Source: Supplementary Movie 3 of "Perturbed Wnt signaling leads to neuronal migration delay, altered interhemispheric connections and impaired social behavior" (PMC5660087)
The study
The authors alter canonical Wnt signalling in layer 2/3 callosal projection neurons of the rat somatosensory cortex while these cells migrate along radial glia, and examine migration, later circuits and behaviour.

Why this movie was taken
To follow the shape of single migrating neurons. Plasmids were electroporated in utero at E18; the inducible transgene was switched on with doxycycline from E21. Acute 300 µm coronal slices were filmed by confocal microscopy at P1, in the cortical plate. Left panel (white frame): control cell. Right panel (blue frame): cell expressing dnTCF4, a dominant-negative TCF4 that cannot bind β-catenin and represses canonical Wnt target genes. Fluorescence of electroporated cells is shown in grey (probably GFP, carried by the plasmids). White arrowhead: cell body; orange arrowhead: tip of the leading process. A graph of leading process length against time appears beside the panels in some frames. The methods give one image per 10 min; the printed clock runs from 00:00 to 07:30 (h:min). Scale bar 20 µm.

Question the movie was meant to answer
How does the leading process behave over time in control and dnTCF4 neurons?

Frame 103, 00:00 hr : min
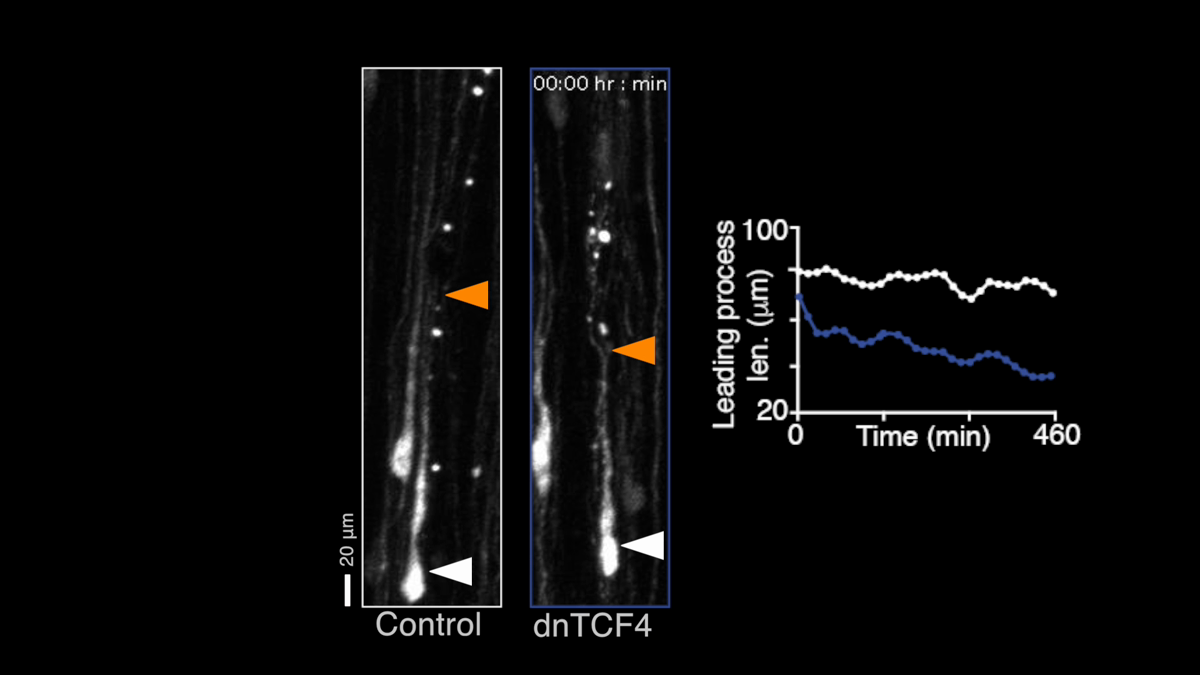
These are young callosal projection neurons climbing through the cortical plate toward layer 2/3. Each is bipolar, with a soma and a leading process pointing toward the pia. From other work, this process grips the radial glial fibre and steers. The centrosome moves into a swelling ahead of the nucleus, then microtubules and actomyosin drive the nucleus forward [PMC7490296], so a stable leading process gives each step its track and anchorage. In canonical Wnt signalling, β-catenin pairs with TCF factors to switch on target genes. dnTCF4 cannot bind β-catenin and keeps those targets repressed, so the comparison asks whether the neuron needs this transcription to maintain its process while migrating.

At time zero both cells are polarised as migrating neurons, so dnTCF4, induced since E21, has not abolished bipolar shape. Each has a thickening ahead of the soma, possibly the swelling that precedes nuclear movement: in the control it is long and lies beyond a narrow neck, in the dnTCF4 cell it sits just ahead of the soma. The dnTCF4 process is somewhat shorter (about 70 versus 82 µm on the graph), slightly beaded, and seems to fork near its marked tip. The scale bar would make both longer, so relative lengths are safer. One frame cannot show whether the dnTCF4 process is retracting.

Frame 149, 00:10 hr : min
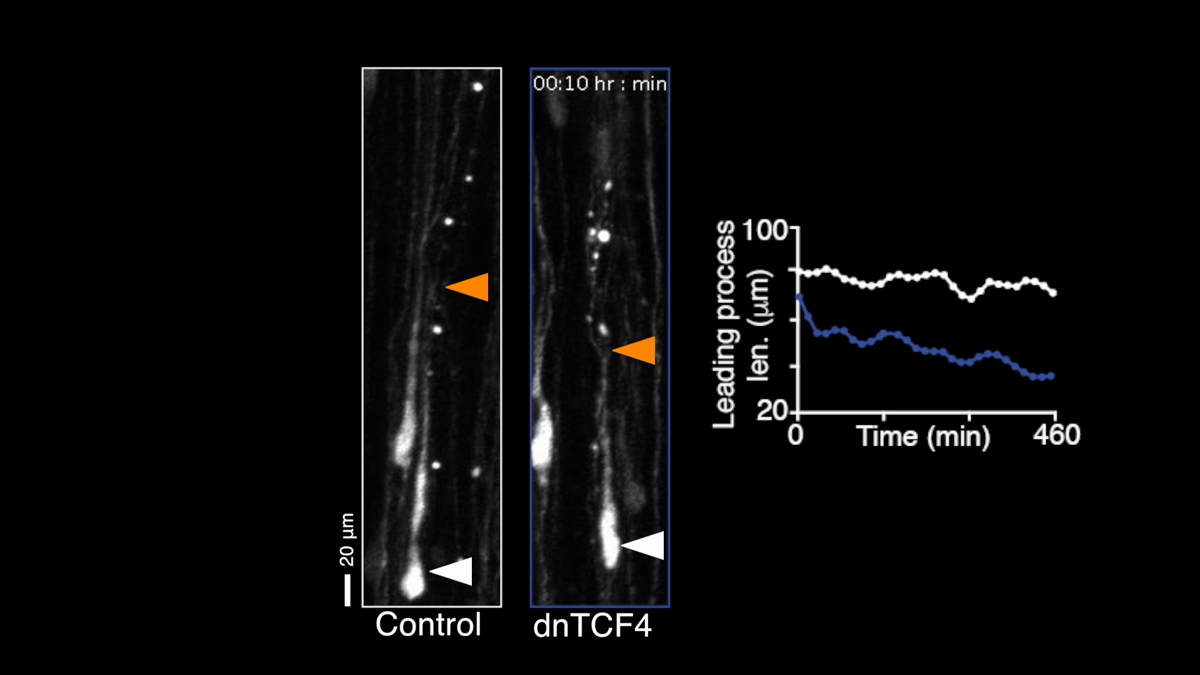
The dnTCF4 neuron is pulling its soma forward, while the tip of its leading process stays in place. Its soma and the thickening just ahead of it have merged into one elongated, tapering body, and the rear has advanced about 5 µm. This looks like nucleokinesis, with the nucleus probably squeezing into the swelling under microtubule pulling and rear actomyosin contraction. The early drop in process length on the graph (about 70 to 64 µm) therefore seems to come from the soma consuming its process without matching tip extension, rather than from tip retraction.

The control soma has not stepped and still keeps its swelling ahead beyond a neck. Its marked tip moves slightly pia-ward, barely more than nearby tissue drifts, so its length is essentially steady. An unmarked neighbour beside it also advances, with a drawn-out front. One step shows that dnTCF4 has not blocked somal movement; whether the tip fails to regrow remains open.

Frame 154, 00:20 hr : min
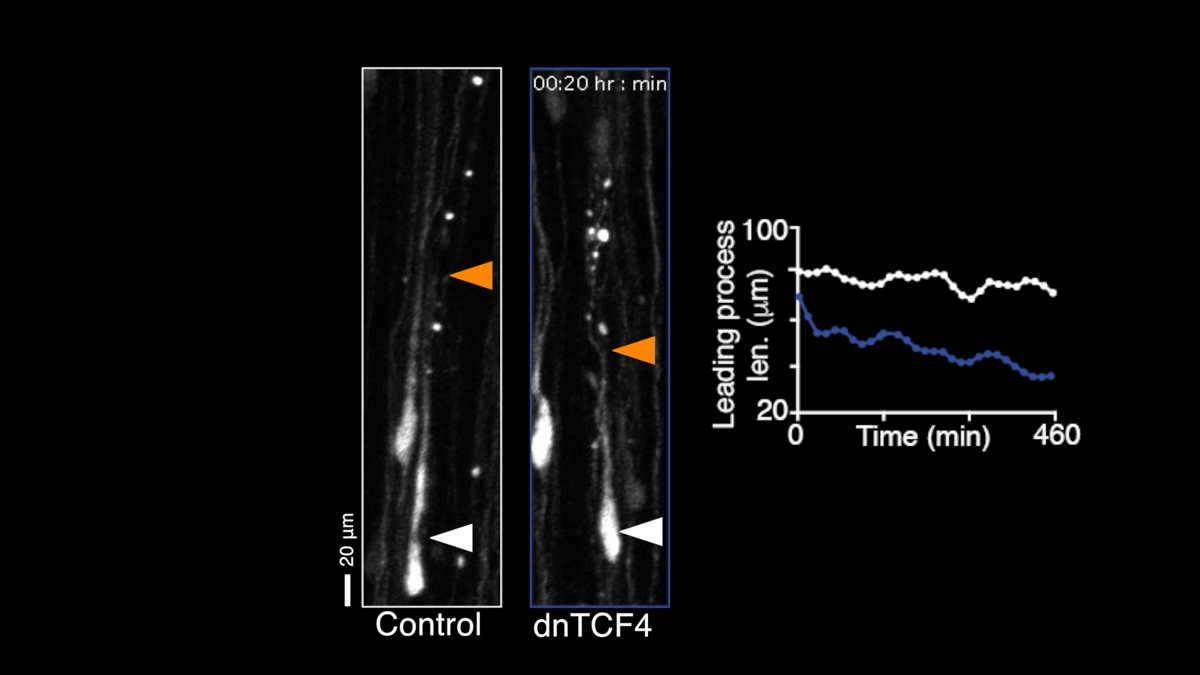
The control neuron now appears to be starting its own somal step. Its rounded soma has stretched forward into the neck, while the swelling ahead has hardly moved and a narrowed stretch still separates the two. This fits a nucleus being drawn toward the swelling, though the nucleus is not labelled. The cell body marker has run ahead of the soma, so it overstates the advance, and the control's tip is too faint to confirm the extension its marker suggests.

The dnTCF4 soma climbs on by roughly 5 µm while the tissue around it barely drifts and the marked tip holds still, so the process again shortens from behind. Its shaft also looks less smooth: a short twig now lies beside its outer part, and a fine stalk seems to join a knob lower down. These may be filopodia or small side branches, perhaps reflecting a less stable cytoskeleton or adhesion, but a neighbour's process entering focus could look the same.

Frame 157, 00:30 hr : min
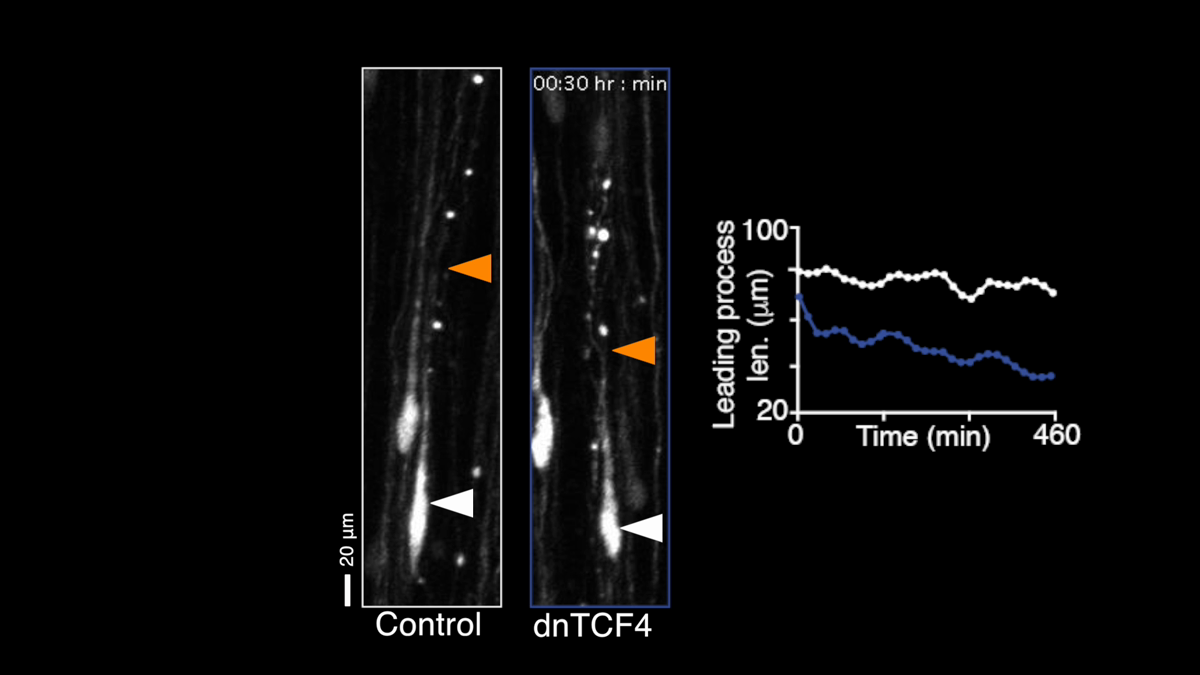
The control neuron has now made its somal step. The rounded soma and the swelling ahead of it have merged into a single spindle, widest where the neck was, so the bulk of the cell body moved about one soma length in 10 minutes while nearby tissue barely shifted. The drawn-out rear fits the nucleus moving into the swelling as actomyosin contracts behind it, though neither is labelled. The front of the swelling advances only slightly, so the move mostly fills cytoplasm already prepared ahead. The leading process persists, but its tip is still too faint to show whether it grew in compensation. Its unmarked neighbour advances several micrometres.

The dnTCF4 soma climbs only about another 4 µm and its process keeps its fork near an unmoved tip marker. The graph still falls, from about 61 to 55 µm, so the early shortening has continued through this half hour. The earlier twig is gone and a fainter patch lies farther pia-ward. The knob now heads a separate beaded strand beside the shaft, which weakens my reading of it as a side branch.

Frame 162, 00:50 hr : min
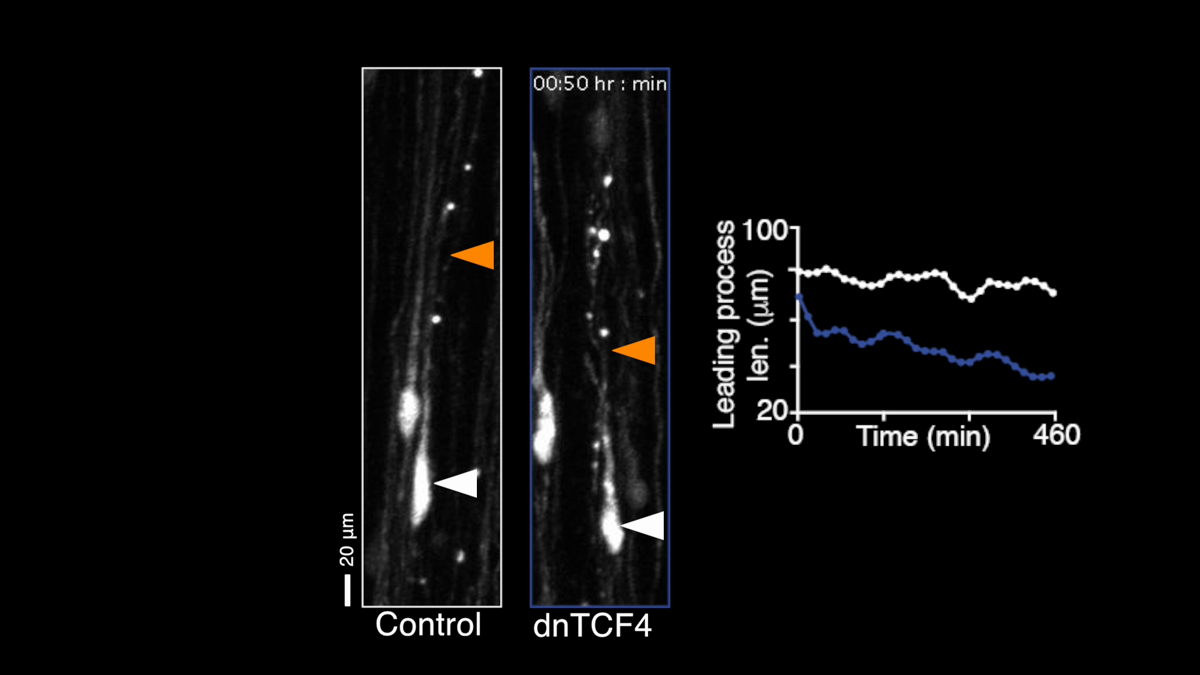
The control neuron finishes its step by pulling up its rear. The long spindle shortens into a teardrop as its trailing end rises about 25 µm, far more than its front, mostly in the first 10 minutes. This fits actomyosin contraction behind the nucleus, though neither is labelled. Its process also seems to be lengthening: by 00:50 a small bright club, on a faint strand continuing the process, lies about 30 µm beyond the tip marker. This is probably the leading-process growth cone, a structure known from other migrating neurons [PMC10924819], although debris beside it makes the reading less certain. The graph stays near 82 µm, so process length is at least kept up as the soma advances.

The dnTCF4 soma has nearly stalled, and its measured length holds near 55 µm. Its process is still being remodelled: a twig sprouts from the shaft below the marked tip by 00:40 and is longer and obliquely pia-ward by 00:50. Its visible junction favours a true side branch this time. The shaft near the soma becomes lumpier, perhaps from unevenly distributed cytoplasm or cytoskeleton. Growth therefore persists, but as branching rather than clear tip extension; whether reduced Wnt target transcription causes this cannot be judged from one cell.

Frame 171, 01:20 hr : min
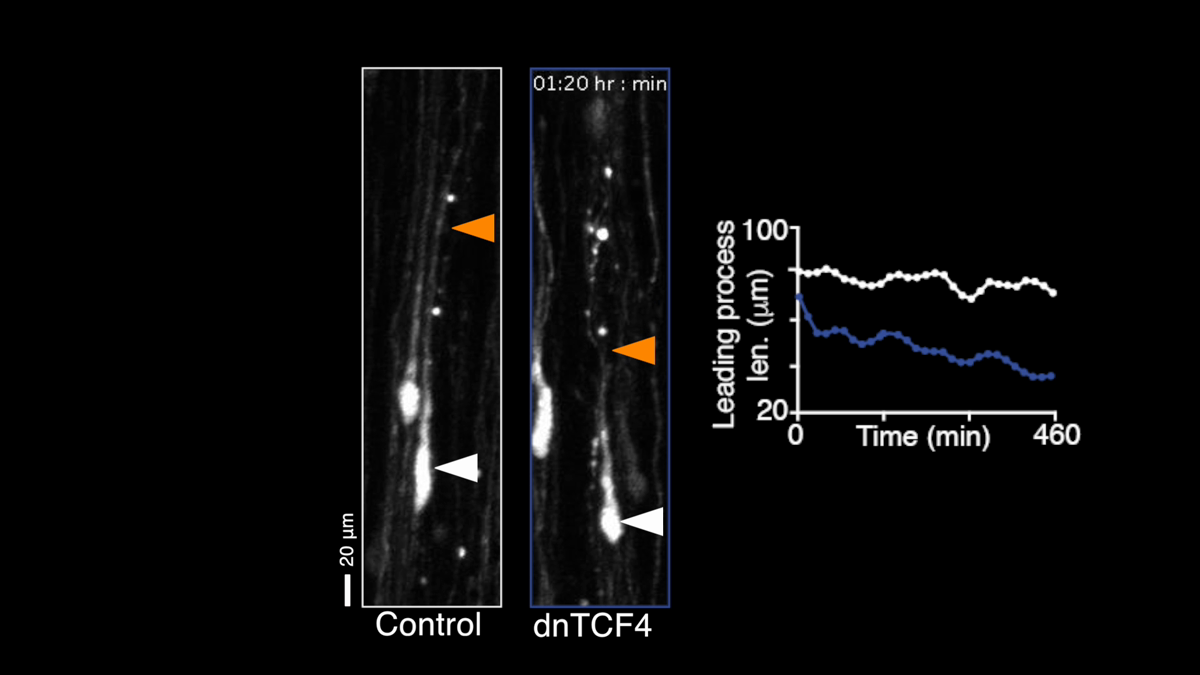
The control neuron extends its leading process while the soma follows slowly. The club-like ending of the process moves pia-ward in each image, about 35 µm in 30 minutes against roughly 5 µm of tissue drift. From other work, the growth cone's traction extends the process before the cell body follows [PMC7490296]. The tip marker lags well behind this ending, so the graph's slight fall (about 82 to 78 µm) probably misses the growth; a process rising into focus could contribute. The soma rises about 9 µm, mostly between 01:00 and 01:10, only a few micrometres more than the tissue. A brighter, thicker stretch ahead of it may be the next swelling forming.

The dnTCF4 neuron pulls up its rear and rounds its soma, leaving a distinct thickening beyond a neck. This probably resets it for another nuclear step, with the swelling separating again from the nucleus, though neither is labelled. The oblique twig is lost, and a short spur lower on the shaft at 01:10 has nearly vanished by 01:20. These side branches seem exploratory and short-lived. The marked tip holds still and measured length stays near 55 µm, so the process is neither retracting nor recovering its earlier loss.

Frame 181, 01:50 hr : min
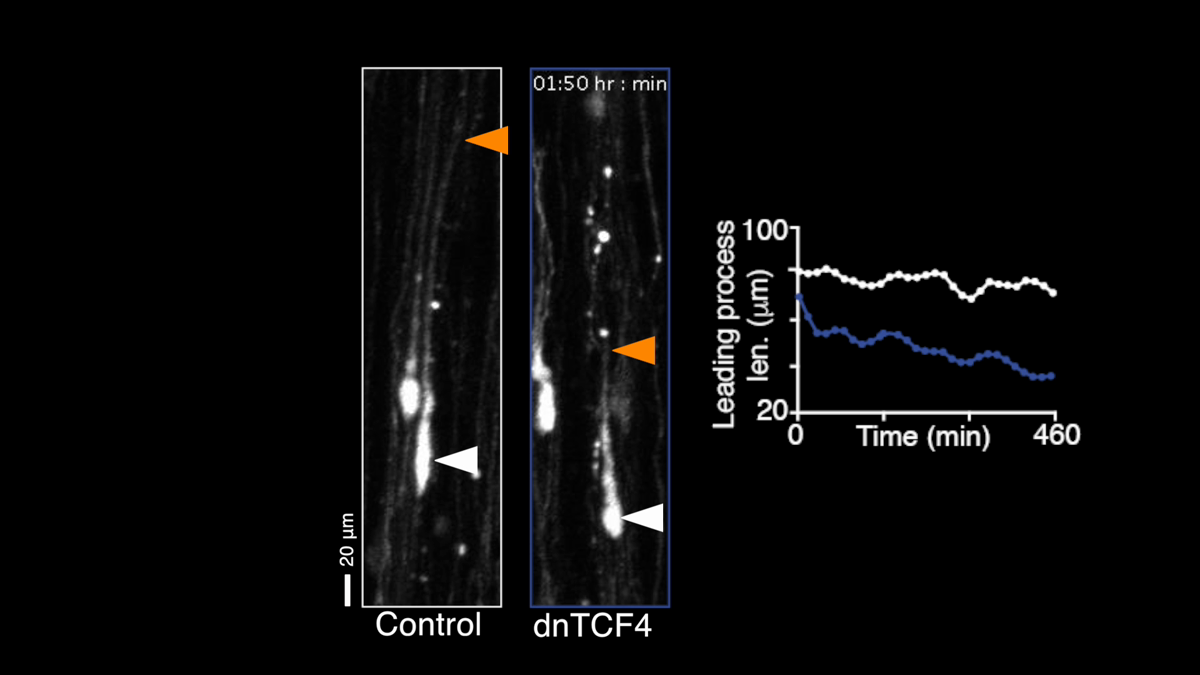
The dnTCF4 neuron makes another slow, partial step, and its leading process again shortens from behind. Its rear edges up about 5 µm while the tip marker holds still, and the graph slips from about 55 to 50 µm. The neck seen at 01:20 has filled, so soma and thickening again form one taper, consistent with a nucleus (unlabelled) moving toward the swelling. An unmarked cell beside it, probably also electroporated with dnTCF4, pulls its rear up further and shows a swelling beyond a neck, so somal movement is not generally blocked here.

The control keeps both ends moving. Its soma gathers up its tail, the rear rising roughly 10 µm against only a few micrometres of drift, and its process ending climbs about another 15 µm, sometimes faintly splayed. The tip marker leaps about 55 µm by the scale bar, far more than the ending itself moves, because it is catching up with growth that began earlier. The graph stays near 75–78 µm, so tip extension is replacing the length that somal advance uses up.

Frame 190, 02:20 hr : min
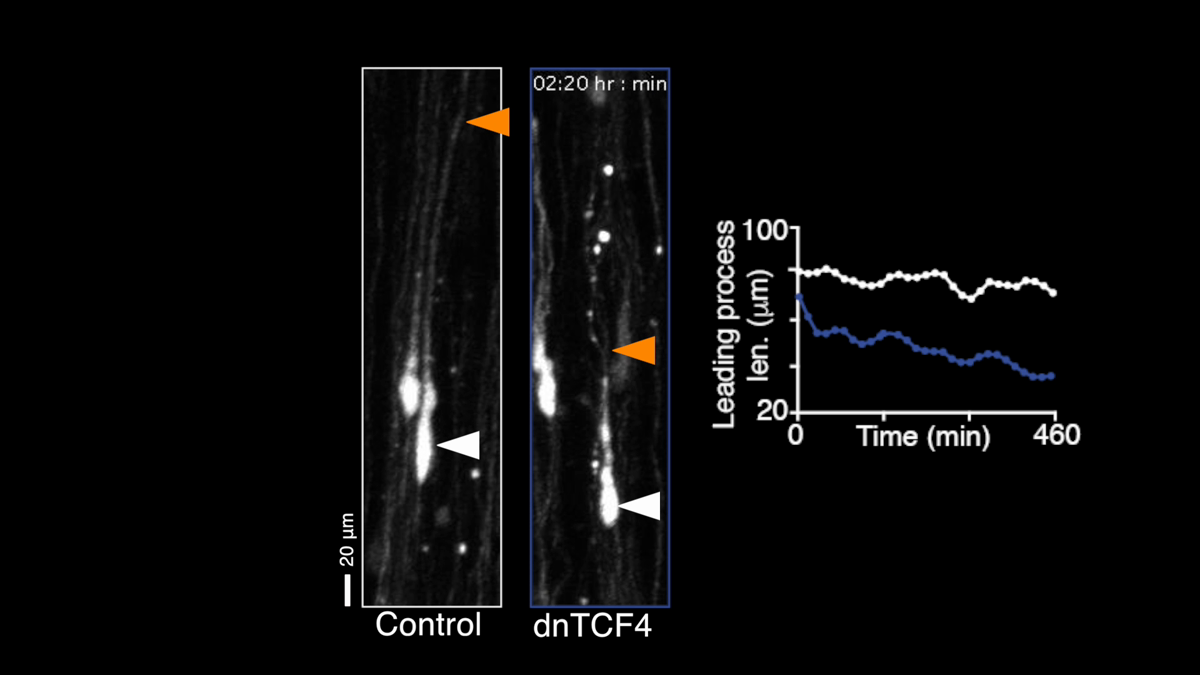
The control neuron is drawing its cell body up toward the swelling ahead. Its rear rises roughly 8 µm, most of it by 02:00, while the bulge beside the neighbouring soma barely moves, so the gap between them narrows. This probably prepares or begins another nuclear step, though the nucleus is unlabelled. The process ending, a brighter club by 02:10 that now lies beside its marker, climbs by a similar amount and the graph stays near 75 µm. Balanced advance at both ends therefore holds process length steady.

The dnTCF4 soma climbs about 5–6 µm against little drift. It elongates into a spindle, and its long taper resolves into a narrower shaft with a small thickening ahead, perhaps cytoplasm gathering for the next step. Its tip marker holds still, so the graph's slight rise (about 50 to 53 µm) is not explained by visible tip growth; where the soma is judged to end may matter. The neighbouring cell advances further, about 10 µm, so slowed somal movement is not a consistent dnTCF4 effect here.

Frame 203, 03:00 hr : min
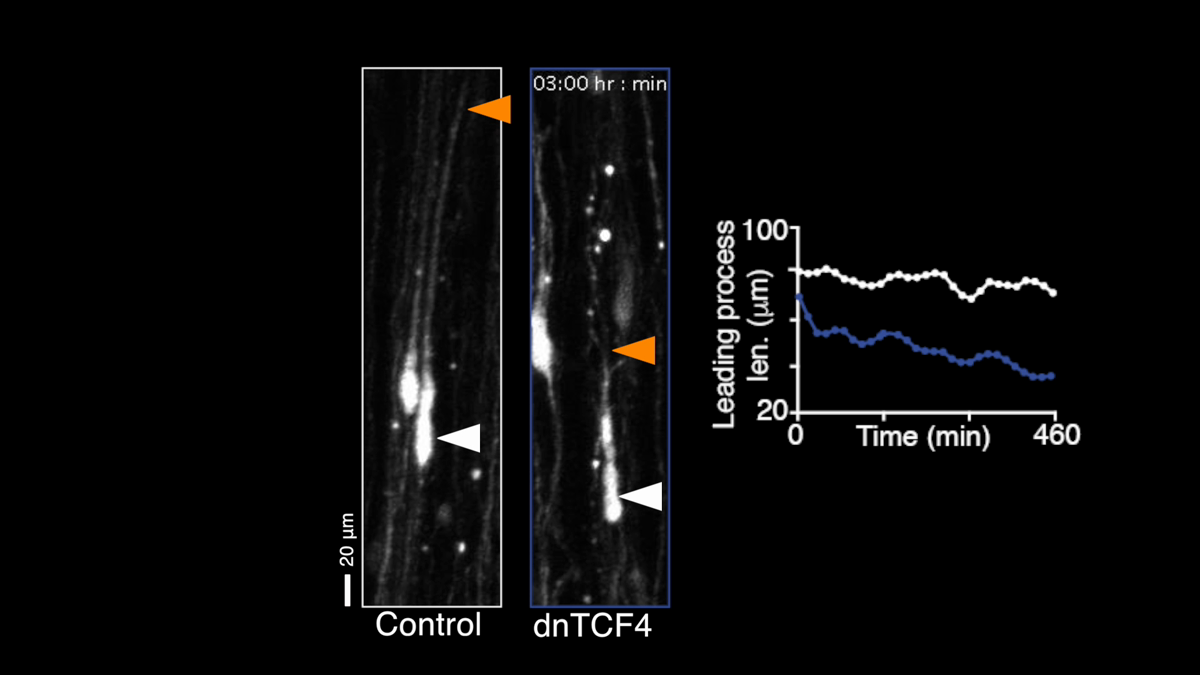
The control neuron completes the cell-body advance begun in the last interval. Its rear rises roughly 9 µm against almost no drift, closing the narrow stretch behind the bulge so that the two form one compact body. This fits the unlabelled nucleus reaching the swelling while actomyosin tightens the rear. The process is not consumed by this step: its outer part stays bright, its ending edges several micrometres pia-ward with the marker, and the graph rises from about 75 to 79 µm.

The dnTCF4 neuron branches instead of advancing. By 02:40 an oblique twig reaches toward the neighbour, then is gone by 02:50; a shorter one just below the marked tip persists to 03:00. Its soma slims and the thickening ahead enlarges, perhaps as cytoplasm shifts forward. Its rear gains about 4 µm by 02:40 but slips back most of that by 02:50, so the pull is not held, and measured length stays near 53–54 µm.

The neighbour climbs some 25 µm, revealing a thin trailing process, possibly its nascent axon.

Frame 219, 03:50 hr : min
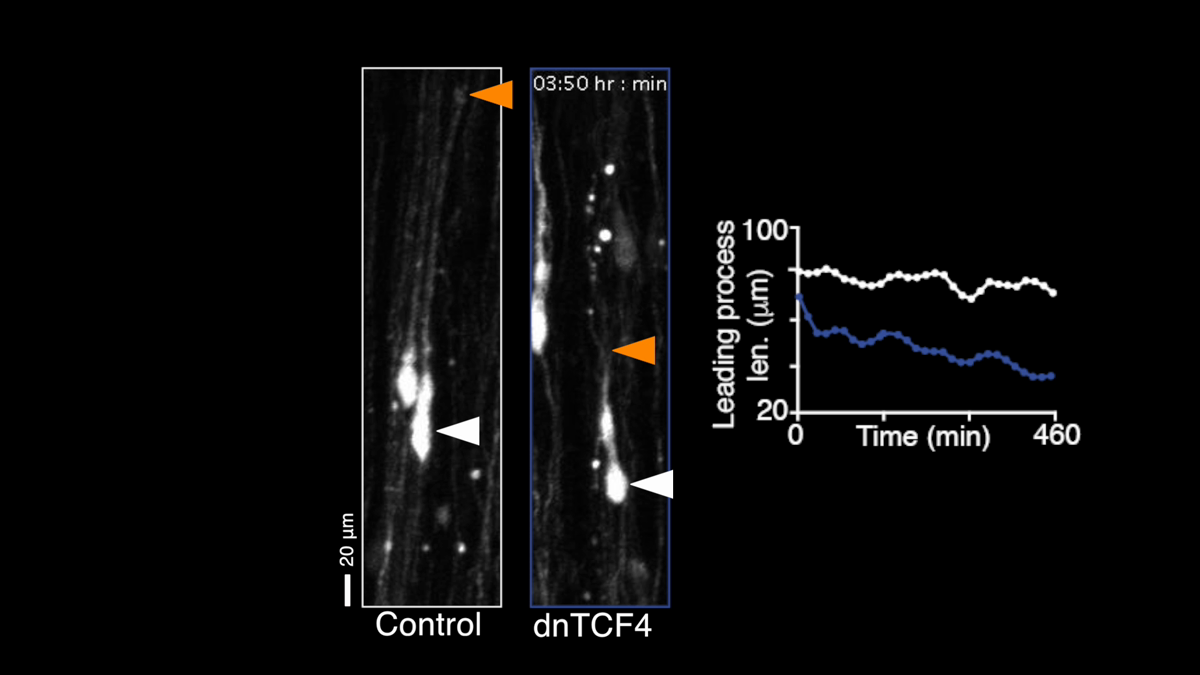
The dnTCF4 neuron keeps bringing its soma up while its marked tip stays put, so the leading process is again shortened from behind: the graph falls from about 54 to 47 µm. Its rear rises roughly 14 µm, most of it by 03:30, when the slim soma rounds up. The swelling ahead barely moves, leaving a distinct neck. This fits rear contraction gathering the soma around the nucleus, though neither the nucleus nor actomyosin is labelled. The twig below the tip has disappeared by 03:10, another short-lived branch, while the fork remains.

The neighbour climbs about as far, with a swelling now separated ahead of its soma, and a dim cell already beyond the marked tip glides about 30 µm further. Translocation therefore remains possible in this tissue; what fails in the marked cell is matching tip advance.

The control neuron creeps up only about 4 µm, and its tip advances by a similar or slightly larger amount. The ending splays at 03:40 and forms a bright knob at 03:50, probably a growth cone. With the graph near 79 µm, the process keeps its length.

